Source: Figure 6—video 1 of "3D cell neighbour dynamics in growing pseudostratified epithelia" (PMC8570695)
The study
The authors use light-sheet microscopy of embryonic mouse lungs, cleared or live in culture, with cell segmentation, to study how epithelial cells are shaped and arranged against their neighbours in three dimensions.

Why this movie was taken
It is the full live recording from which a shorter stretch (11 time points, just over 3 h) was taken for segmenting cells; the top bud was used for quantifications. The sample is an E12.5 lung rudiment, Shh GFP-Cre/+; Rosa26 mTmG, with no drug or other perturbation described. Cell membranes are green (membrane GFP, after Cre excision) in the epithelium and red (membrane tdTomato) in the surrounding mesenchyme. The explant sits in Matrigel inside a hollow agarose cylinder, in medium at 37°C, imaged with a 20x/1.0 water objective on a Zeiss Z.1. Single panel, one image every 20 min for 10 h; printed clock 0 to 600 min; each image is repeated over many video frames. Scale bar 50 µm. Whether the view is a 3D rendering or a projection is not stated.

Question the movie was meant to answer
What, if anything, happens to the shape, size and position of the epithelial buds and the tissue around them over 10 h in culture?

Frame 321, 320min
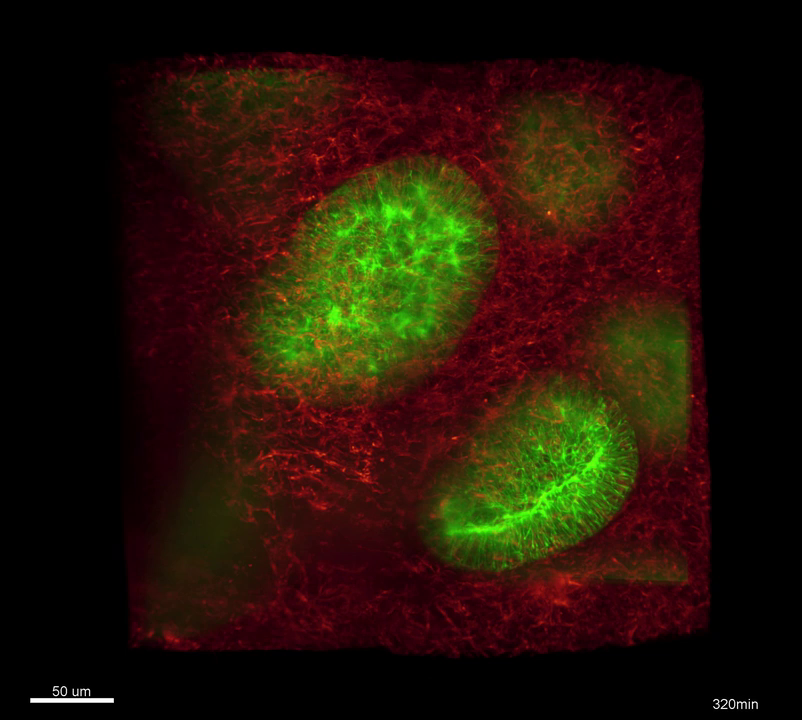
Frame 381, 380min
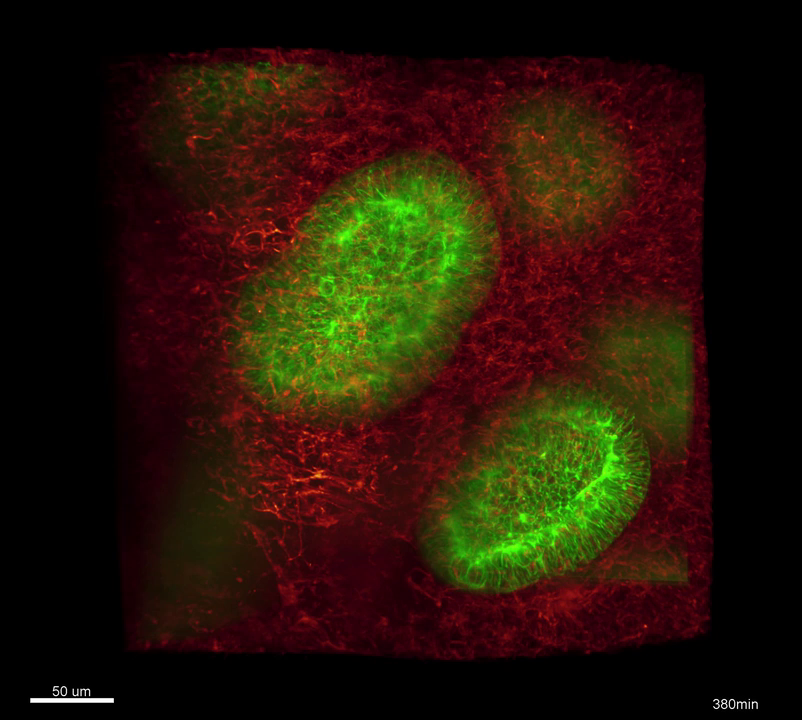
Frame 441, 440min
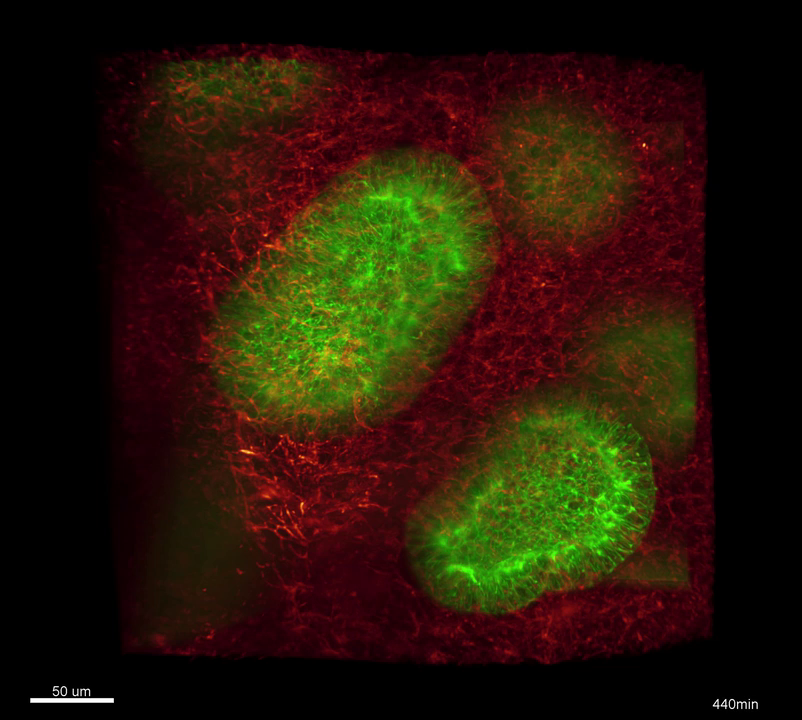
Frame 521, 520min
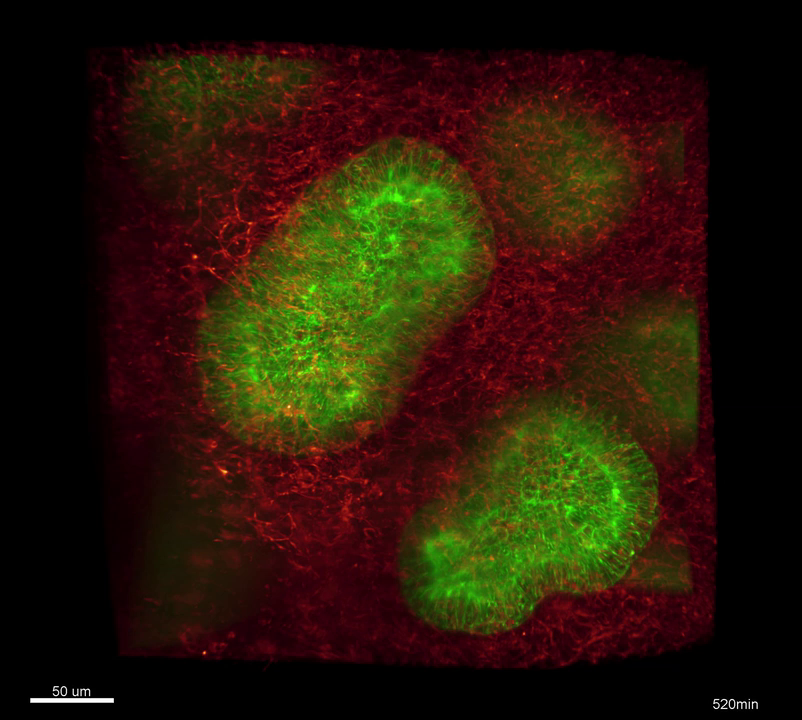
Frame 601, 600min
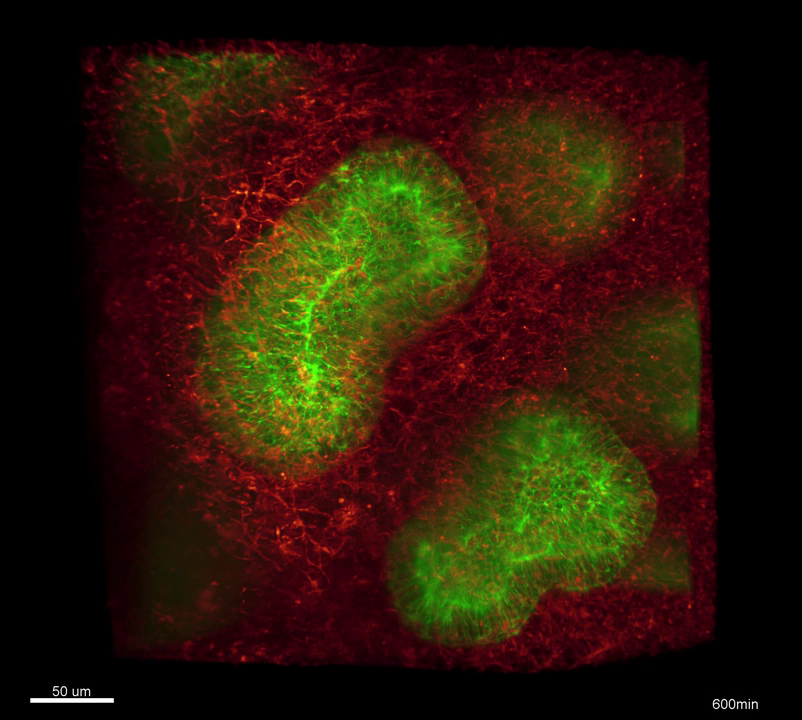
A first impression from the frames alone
Two kinds of indentation in one explant: a fixed cleft passed by growth, and a wall that moves inward. Seen: the lower bud's cleft base hardly moves from about 420 min while the smaller lobe advances beside it. The upper bud's wall instead moves inward by roughly 15-20 µm after about 520 min, when its outline area has levelled off. Inference: the first fits local restraint during growth. The second needs active folding, pushing from outside, or loss of lumen pressure. Finding both in neighbouring buds would suggest that similar bud shapes can arise by different mechanics.

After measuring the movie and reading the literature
Neighbouring lung buds indent in two ways
In one cultured mouse lung, one bud became notched because its lobes grew past a wall that stayed put, while its neighbour became waisted because one wall moved inward by about 20 µm as the bud bent and lengthened; what drove either is untested.

Two neighbouring buds in one E12.5 lung explant become two-lobed in the last three hours of the recording, and in the image plane they do so differently. The count is one bud for each mode, so this is a contrast between two buds and not a rule.

In the lower bud, the wall at the cleft base stays within about ±1.5 µm from 420 to 600 min, while the line touching both lobes advances 11.5 µm and the cleft deepens from 3 to 16 µm. In the upper bud, the line touching both lobes recedes 4.8 µm while the right wall moves 23.5 µm inward from 460 min, and the concavity reaches about 20 µm. The movement starts at about 440-480 min, earlier than the reader said. Projected area levels off near 500 min as the reader said, yet the bud goes on lengthening and its waist narrows by about 17 µm.

The reader's main refutation was correction for rotation. After rigid alignment of each bud, the upper wall is still 19-20 µm inward. The lower wall is then also 5-7 µm inward. The contrast survives, but partly as a difference of degree, and rotation out of the plane cannot be tested without the 3D stack. The whole waist shifts leftward as well as narrowing, so bending is part of the change.

Mechanism is untested. Mesenchyme beside the upper waist moves about 6 µm, far less than the wall, which speaks against a simple push. Mesenchyme at the lower cleft is nearly still, which fits restraint, but that measurement is noisy and changed sign with window size.

A plain account of the upper bud is that it turns from a round tip into a bent, longer bud with a narrower lumen. The segmented apical patch narrows from 50 to 24 µm after 100 min of the sub-series, though it widened before then and the authors moved the segmented region. Bud thickness and volume rise. Against this, individual cells in Figures 7c and 8d show no gain in height, and narrowing alone does not explain a one-sided indent. Collapsed lumens are known in elongating lung tubes, and lagging cleft cells are known from live lung imaging, which accounts for the lower bud.

Figure 6a pictures the upper waist; the passages I read do not discuss it or the lower bud. What is left as new is one case of the two motions side by side. It is real and measurable, but it does not show that the mechanics differ.

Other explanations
1. Out-of-plane rotation bringing a pre-existing saddle into profile, about 20%. For: projection only; a shallow left notch (5-8 µm, 380-420 min) vanishes before the right one appears and the in-plane axis turns about 7 degrees; whole waist texture shifts the same way on both sides. Against: in-plane rigid alignment leaves 19-20 µm; texture motion is non-uniform; the lumen and segmented surface become waisted. Needs the 3D stack.
2. Difference of degree, about 25%. Relative to each bud's rigid frame both walls go inward, 19-20 against 5-7 µm; mean tissue drift is about 4 µm left and 7 µm down.
3. External push by mesenchyme, about 10%. Neighbouring mesenchyme moves about 6 µm against 23.5 for the wall, but depths are mixed.
4. Smooth-muscle constriction or restraint: no marker, cannot tell.
5. Pressure loss or failing culture, about 15%. For: both buds' projected growth slows from about 440-500 min, lumen patch narrows. Against: epithelial volume still rises.
6. Airway peristalsis, under 5%: motion is monotonic over eight successive images.

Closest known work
Nearest: PMC6156511 (opened), E12.5 mouse lung, Shh-CreER; mTmG, 5 h live, n = 3: tip cells move out while cleft cells lag behind. It accounts for the lower bud. Left as new: a neighbour with a one-sided inward wall (1 bud).
PMC8126414 (opened): same laboratory; elongating lung tubes have collapsed lumens, tips and branch points wider; cause unknown. Fits the upper bud's narrowing; no one-sided waist in the passages read.
PMC9536751 (opened): chick airway; collapse favours buckling, dilation suppresses it. Different species and an FGF10 bead.
PMC10300433 (opened): mammary bifurcation, motility repressed at the branch point; says mammary clefts, similar to lung bifurcations, begin as shallow indentations that narrow and deepen, citing Schnatwinkel and Niswander 2013 and Kim 2015; notes smooth muscle is dispensable (Young 2020). Those primary papers were not opened.
PMC10112963 (abstract only): cells slow at the nascent mammary cleft.

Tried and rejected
Fixed-threshold segmentation merged the lower bud with a dim neighbour; lower-bud areas before about 500 min at thresholds 36-42 stay affected and were not relied on. Small-window mesenchyme tracking at the cleft gave opposite signs at two window sizes (+3.8 and -7.7 µm), so restraint by adjacent mesenchyme is weakly supported even with distance bins. Whole-layer thickening as a sufficient cause was weakened by Figures 7c and 8d. Searches for the primary smooth-muscle papers failed.

